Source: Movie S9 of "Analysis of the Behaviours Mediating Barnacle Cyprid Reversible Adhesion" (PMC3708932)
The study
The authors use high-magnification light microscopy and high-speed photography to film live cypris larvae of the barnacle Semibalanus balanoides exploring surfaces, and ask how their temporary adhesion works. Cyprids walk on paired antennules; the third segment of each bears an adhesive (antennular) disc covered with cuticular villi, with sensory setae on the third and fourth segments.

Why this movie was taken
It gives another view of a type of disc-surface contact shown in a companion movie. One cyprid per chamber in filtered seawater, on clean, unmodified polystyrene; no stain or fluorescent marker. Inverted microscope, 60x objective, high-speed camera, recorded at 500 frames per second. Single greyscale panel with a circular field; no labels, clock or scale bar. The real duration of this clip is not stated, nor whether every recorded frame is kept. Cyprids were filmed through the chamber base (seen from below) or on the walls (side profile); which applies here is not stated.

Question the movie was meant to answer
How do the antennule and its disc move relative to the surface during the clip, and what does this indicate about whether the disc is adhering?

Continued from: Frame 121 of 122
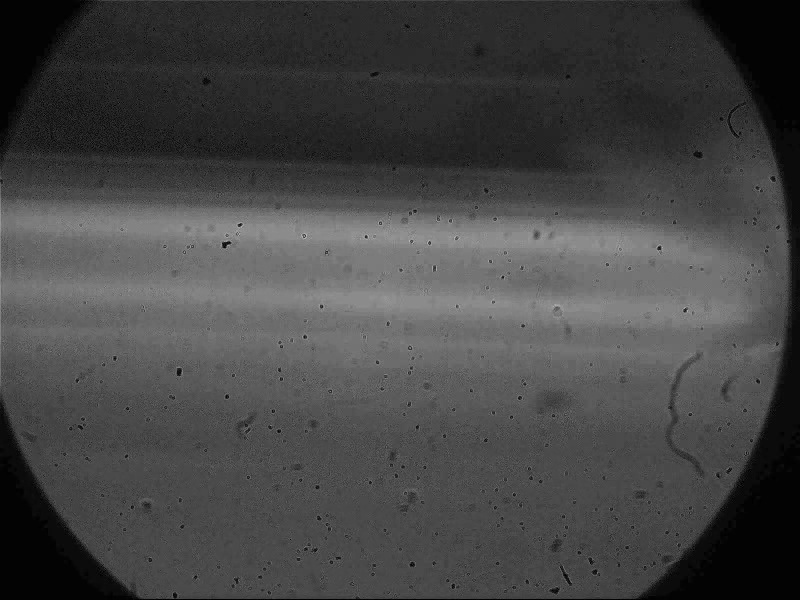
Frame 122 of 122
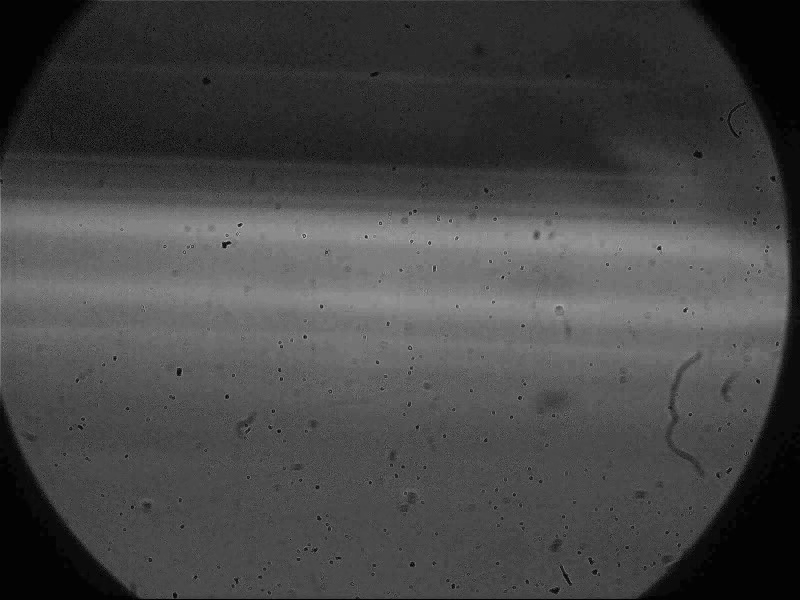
The cyprid has now withdrawn the antennule's tip entirely from view, and nothing is left at the old contact site to suggest that the disc was still tethered. The shadow at the field's edge has cleared at disc level. Nearer the body, a blurred boundary, probably the proximal limb or part of the body, is still moving the same way. Continued movement there shows that the stroke involves proximal muscles or the whole body, and not only recoil at the disc.

A suspended particle shifts only slightly in the same direction, so the water there is at most stirred in the limb's wake. The sharp specks and blurred patch that never move are fixed marks in the image, so they report neither flow nor a deposit.

Overall, the disc tilted and pivoted about a local contact; when the limb pulled, its setal side shifted first and its distal rim came away last, within a few frames and without visible stretching. That fits partial attachment at the disc's rim better than firm whole-disc adhesion or a free touch, although friction, very fast peeling and invisible residue cannot be excluded.

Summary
A cyprid walks on paired antennules, each bearing a disc of villi that can hold a surface temporarily; the limb above largely positions the disc. If all frames were kept at 500 per second, the movie lasts about 0.24 s.

The antennule swung slightly toward the setal side, peaking near frame 12 (22 ms), swung back by frame 25 (48 ms), and was nearly still through about frame 60 (120 ms). A second swing had two peaks, near frames 69 and 77 (136 and 152 ms), with a partial rebound between them. It reversed by frame 84 (166 ms) and wobbled briefly before settling by frame 101 (200 ms). Throughout, the disc tilted and pivoted close to its site, its distal margin drawing back by about a tenth of the disc's length.

After frame 110 (220 ms) the limb pulled away from the setal side, faster with each frame. The disc's setal-side margin shifted first while the distal rim lagged. At frame 118 (234 ms) most of the disc was swept along with the rim still trailing near its site, and by frame 119 it was free. The limb moved fastest in that step, then slowed, and by frame 122 the tip had left view. Proximal muscles or body movement probably drove the stroke.

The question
The movie answers this partly. It clearly shows the motion: the limb swings in both directions while the third segment tilts and pivots about a nearly fixed distal area (frames 1–115). As the limb pulls away, the distal end creeps but lags (frames 115–118), and it is the last part to leave (118–119).

Adhesion is likely but not proven. A rim that stays put for over 200 ms and lags under a growing pull fits local attachment at the disc's periphery. In a companion movie seen in profile, a disc likewise tilts until only its rim touches, and the rim stays put while the limb moves. In a movie of cyprids bumping a wall, the discs touch for only a few frames and come away with the body. Friction beneath a flexible, resting disc could still produce the lag. No stretching or tether is resolved, force is not measured, and firm whole-disc adhesion is unsupported. Motion blur hides how contact broke, and the gap between disc and polystyrene is never seen.

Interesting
First, the disc turns about a small distal area and lets go there last (frames 63–118), which could mean that only the rim holds. I am fairly sure of the pivot but less sure of the contact. Interference reflection microscopy or evanescent-wave imaging could map it during swings.

Second, the long setae bend or roll more at their tips than their bases during the second swing and wobble (frames 63–101), yet lag at the tips during the pull (frames 115–117). They might sense limb motion or water drag, though passive bending is enough to explain this. I am fairly sure of the movement, not the function. Nerve recordings during controlled deflection, or tracking cyprids after seta removal, would test it.

Third, the limb's steps grow gradually from frame 112, rise about tenfold between frames 118 and 119, and then halve. This could be a contact yielding with elastic recoil, or simply a brief muscle stroke; the sharp peak at release leans me slightly toward the first. Faster imaging on a force-sensing substrate, compared with strokes made without contact, could separate them, and protein staining afterwards could reveal residue.

